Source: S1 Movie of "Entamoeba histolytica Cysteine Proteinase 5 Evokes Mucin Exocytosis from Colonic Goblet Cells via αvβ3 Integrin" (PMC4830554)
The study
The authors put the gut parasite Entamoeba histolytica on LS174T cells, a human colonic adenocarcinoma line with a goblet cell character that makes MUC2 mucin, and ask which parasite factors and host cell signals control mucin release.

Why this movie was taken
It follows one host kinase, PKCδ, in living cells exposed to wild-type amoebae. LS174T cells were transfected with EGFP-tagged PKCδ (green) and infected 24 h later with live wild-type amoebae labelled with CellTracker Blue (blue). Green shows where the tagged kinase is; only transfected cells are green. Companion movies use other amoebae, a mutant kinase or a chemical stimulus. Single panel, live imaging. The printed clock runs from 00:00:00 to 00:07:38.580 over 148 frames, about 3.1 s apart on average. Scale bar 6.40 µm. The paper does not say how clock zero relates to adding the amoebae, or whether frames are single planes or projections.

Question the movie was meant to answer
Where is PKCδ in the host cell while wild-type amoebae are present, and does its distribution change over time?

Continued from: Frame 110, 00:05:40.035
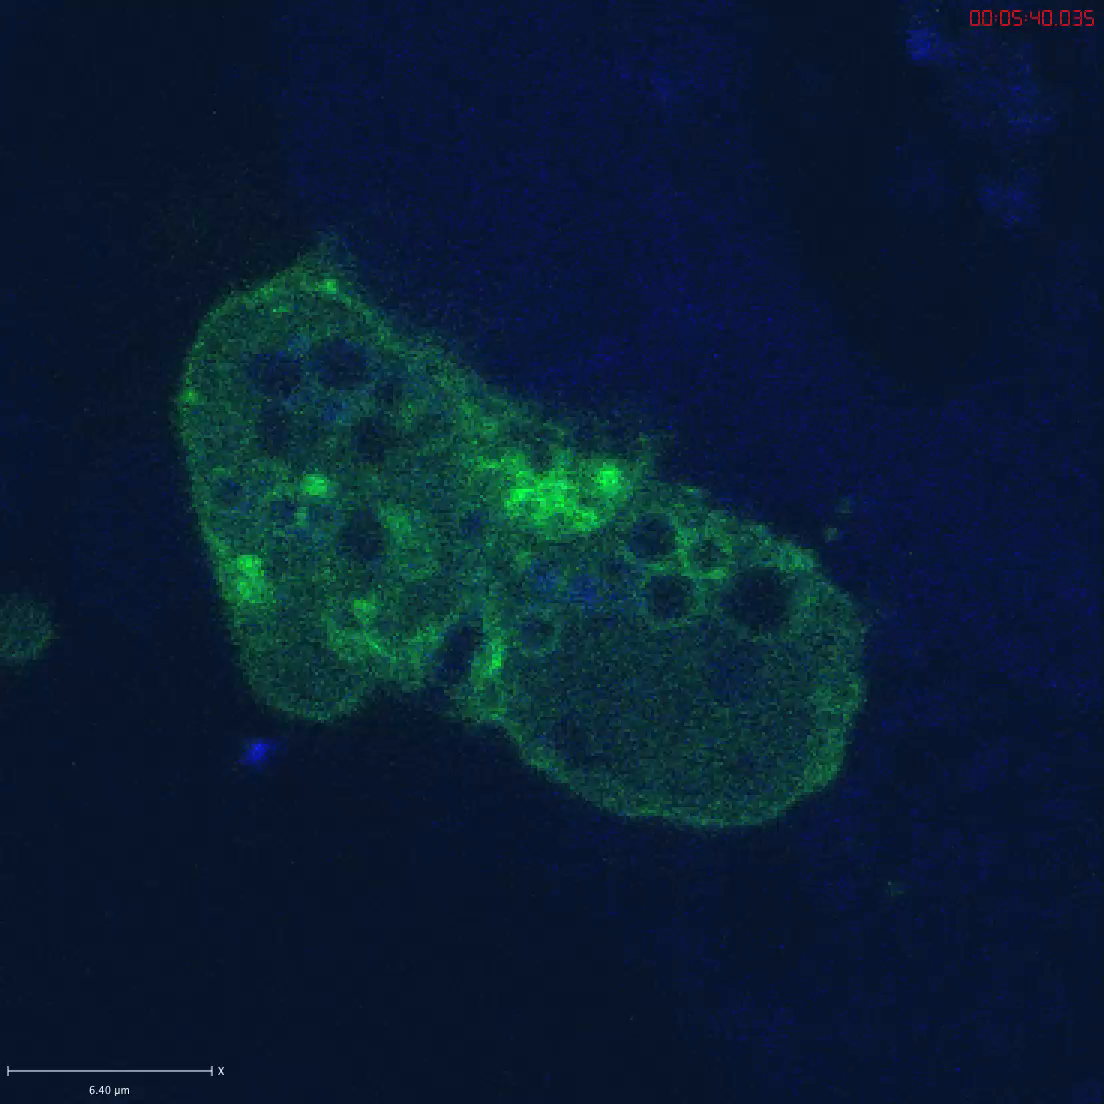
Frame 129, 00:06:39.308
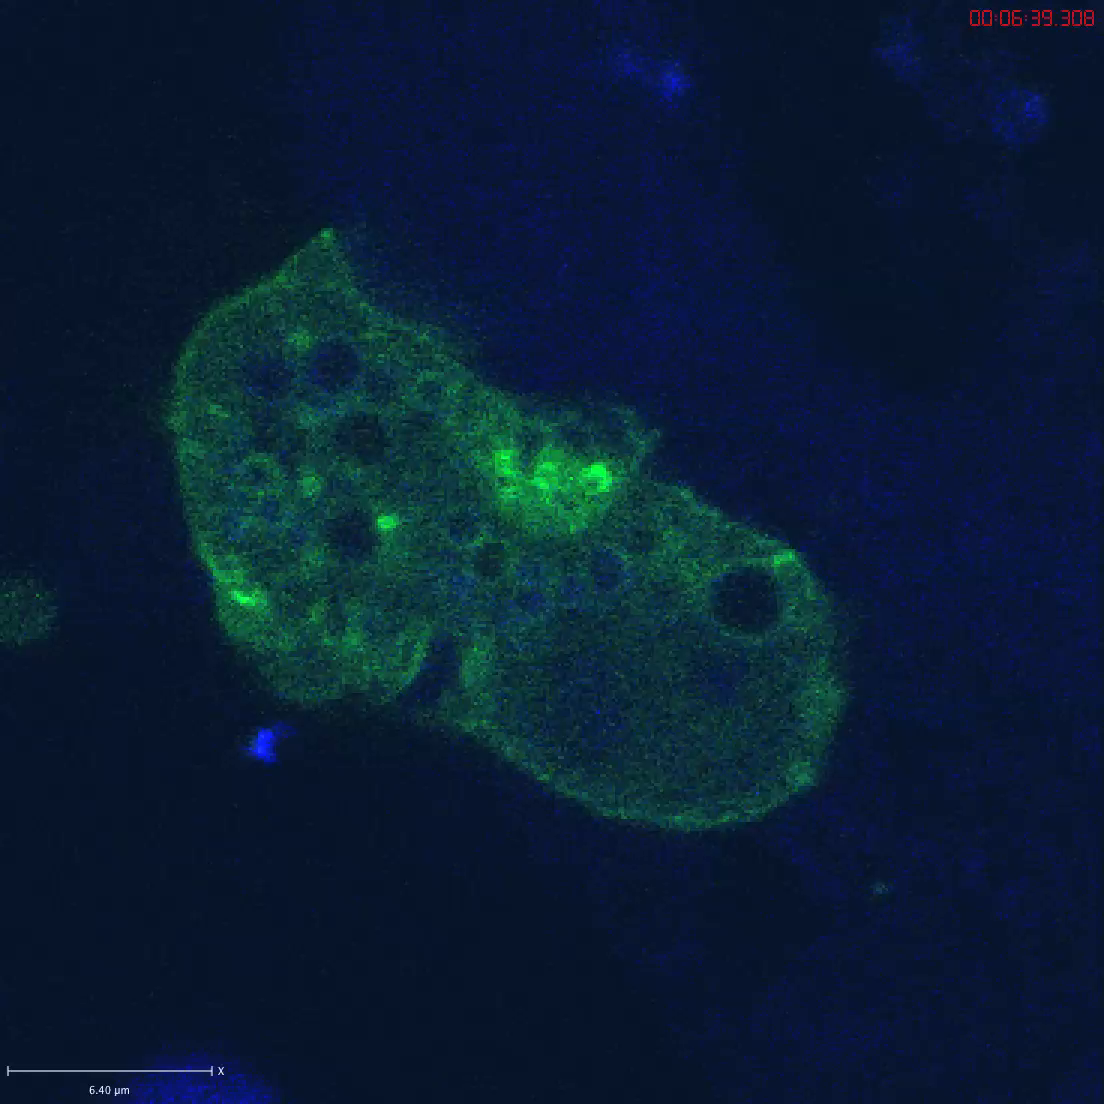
The host is absorbing its middle lobe: the tip draws back about another 0.5 µm and the flank smooths into the upper lobe, supporting slow cortical contraction of an old bleb. In the lower lobe, most of the clustered, PKCδ-ringed spaces vanish between about 5:58 and 6:08, while the neighbouring 2 µm space turns crisp but does not widen. That gives no support for fusion into it; focal shift or rearrangement fits better, and release of contents cannot be inferred.

PKCδ reorganises locally: the flank patch thins into a streak along the edge, one spot sharpens beside an upper-lobe vacuole, and another marks the lower lobe's edge. The lower lobe's rim is now almost twice as bright as the dim area inside it. The edge is little brighter than a minute ago and part of the contrast comes from the interior fading, so kinase is holding at this membrane, with little sign of fresh recruitment.

The small CellTracker-labelled body brightens and changes shape but barely moves for a minute, so it is more likely an amoebic fragment or tethered remnant than the advancing tip I suggested. A larger labelled mass enters view roughly 11 µm away at about 6:24, probably an amoeba returning.

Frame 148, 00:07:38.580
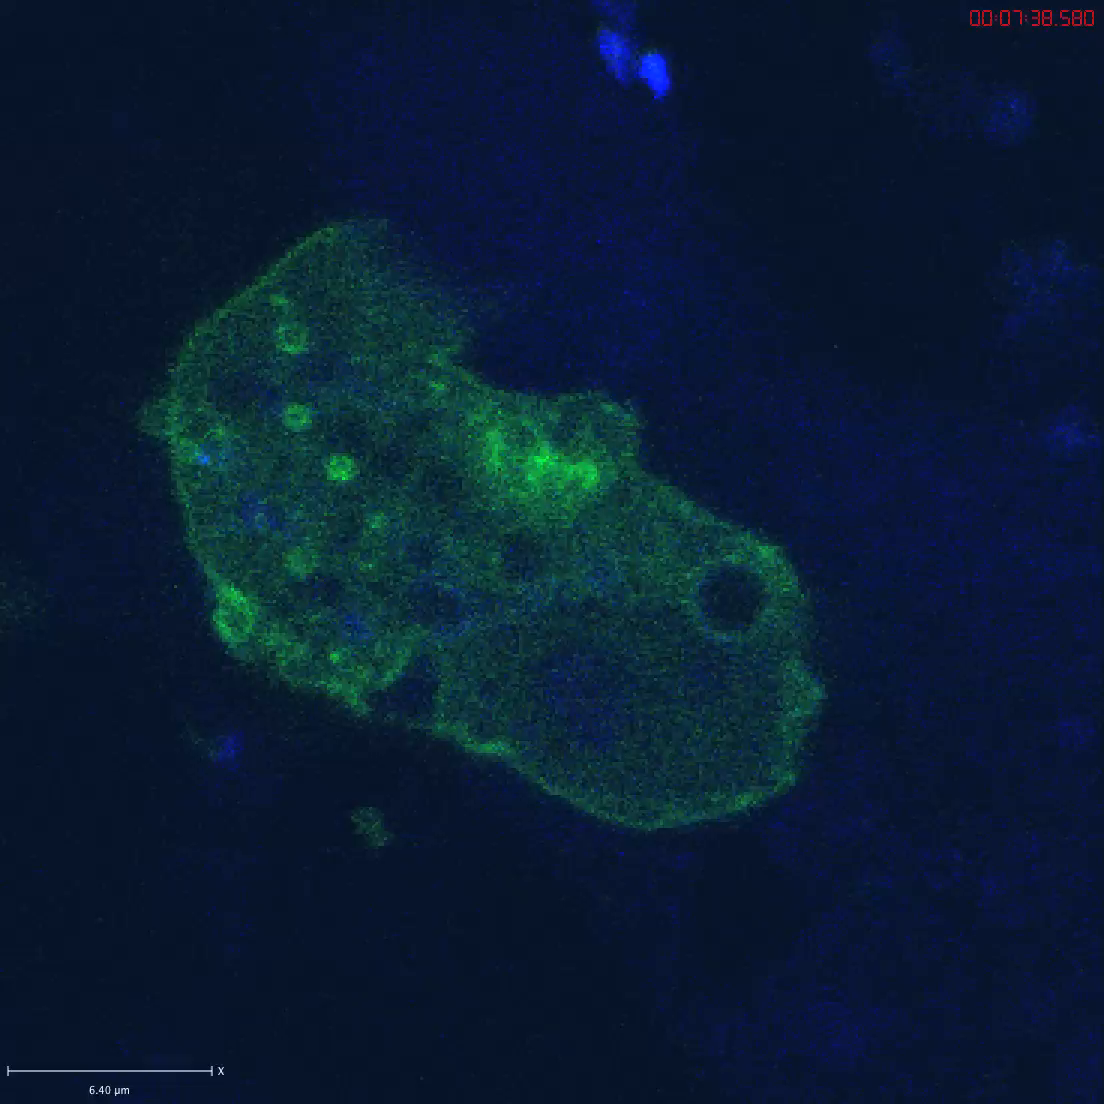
PKCδ now marks small ring-shaped compartments in the host's upper lobe more clearly. From about 7:10, several spots resolve into rings roughly 1 µm across, and the flank streak opens into a ring about 1.5 µm wide against the plasma membrane. The kinase is probably on or around vesicles, but several dark spaces nearby fade over the same period, so a focal change could expose these rings. Without MUC2, neither their contents nor fusion can be judged.

The lobes now read as one continuous cell with a single visible nucleus: the broad dim area in the lower lobe holds darker round spots, probably nucleoli. The bright patch beside it dims and spreads; its position suggests Golgi or other perinuclear membrane. The 2 µm vacuole barely changes, giving no sign of emptying. A thin rim persists along much of the upper and lower lobes, and the lower lobe's is still about twice as bright as the nuclear area inside it. It was barely present at clock zero, so modest peripheral enrichment is likely, with most kinase still inside.

The distant labelled mass fades until about 7:26 and produces no new contact. The small CellTracker-labelled body also fades, while a kinase-containing fragment appears beyond it, possibly shed host material.

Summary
PKCδ links receptor signalling to secretion: in other secretory cells, diacylglycerol draws it to membranes, where it can promote granule release. At 0:00 the tagged kinase was mainly diffuse in the host, with bright patches and no continuous rim. The host is probably one lobed cell: only one nucleus shows, and by 7:38 its cytoplasm is continuous. The amoeba probed it by bleb-like lunges. At 0:06 a lobe pushed the host's middle lobe in, then released it by about 0:44. Strikes beginning at 1:34 and 2:08 brought only brief apparent contact, then none. By 2:42 the amoeba had left the imaged plane; a labelled mass returned about 11 µm away from 6:24 to about 7:26 without touching.

The host kept remodelling without visible contact. Its imaged area grew by about 40% between 0:37 and 4:41, through spreading, swelling or a changing focal plane. Its middle lobe bulged, and a dark compartment reached about 3 µm by 2:33. A faint PKCδ rim arose on this lobe from about 1:40 and grew until 3:41, while smaller spaces opened after 3:13. The lobe later shortened and lost its rim, but the rest of the cell edge kept one to 7:38. Mucin was unlabelled, so the movie shows neither secretion nor its absence.

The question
The movie supports a modest, slow move to the periphery. During first contact (0:06 to 0:44) PKCδ was no brighter at the touched edge than inside. The middle lobe's edge then became about 20% brighter than its cytoplasm by 1:40 to 1:55, 25% by 2:42 and 65% by 3:41, where it levelled off. Around the whole cell, the edge-to-interior ratio rose from about 1.0 to 1.35. Even cytosol would not make a bright edge, so some kinase is at the membrane; its spread away from the contact site suggests a cell-wide response. The edge mostly held its brightness while the interior dimmed, which bleaching, vacuoles and a changing focal plane could partly explain.

Companion movies, one cell or cell group each, set the scale. The chemical stimulus PMA raised the same ratio from about 0.9 to nearly 2, with a much stronger rim. With EhCP5-deficient amoebae it rose from 0.95 to 1.17, but there the edge itself dimmed, and over the nucleus the edge contrast fell. The kinase-dead PKCδ cells gained no rim. Wild-type amoebae therefore go with a response weaker than PMA and somewhat above EhCP5-deficient amoebae. With no pre-infection baseline and no replicates here, its cause is not settled.

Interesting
1. PKCδ outlines internal rings about 1 to 1.5 µm across, clearest from 7:10 to 7:38, and a bright patch beside the nucleus. The patch may be Golgi, where PKCδ-GFP collects in HeLa cells given propofol (PMC10662334); the rings may be endosomes or mucin granules. I am confident of the structures, but not of their identity or of true membrane binding. Test with MUC2, Golgi and endosome markers, a membrane dye and a C1-domain mutant.

2. The host blebs and gains vacuole-like spaces, while a kinase-containing sphere drifts freely. Blebs also form on a small cell in the kinase-dead movie, so active tagged kinase may not be needed. Diffuse signal in the CellTracker channel fills this host and its untransfected neighbours from clock zero, so it is probably autofluorescence or spread dye. Only the spots inside the host, clearer from about 5:00, are candidates for uptake, and granules entering focus fit as well. Confidence is moderate for blebbing and low for injury or uptake. Test with z-stacks, a viability dye, calcium imaging and uninfected transfected cells.

3. The amoeba repeatedly touches or nears the host without visibly biting it, and the rim appears only after the first contact has ended. Brief probing might suffice to signal with a delay, or secreted factors might act instead. Later work names EhCP5 binding to host integrins upstream of PKCδ (PMC5626970), but credits earlier work, possibly this study, so it is not independent evidence. Confidence is high for repeated approaches and low for cause. Test with galactose, which blocks the amoeba's Gal/GalNAc lectin, with an integrin blocker and with conditioned medium, using a diacylglycerol sensor.

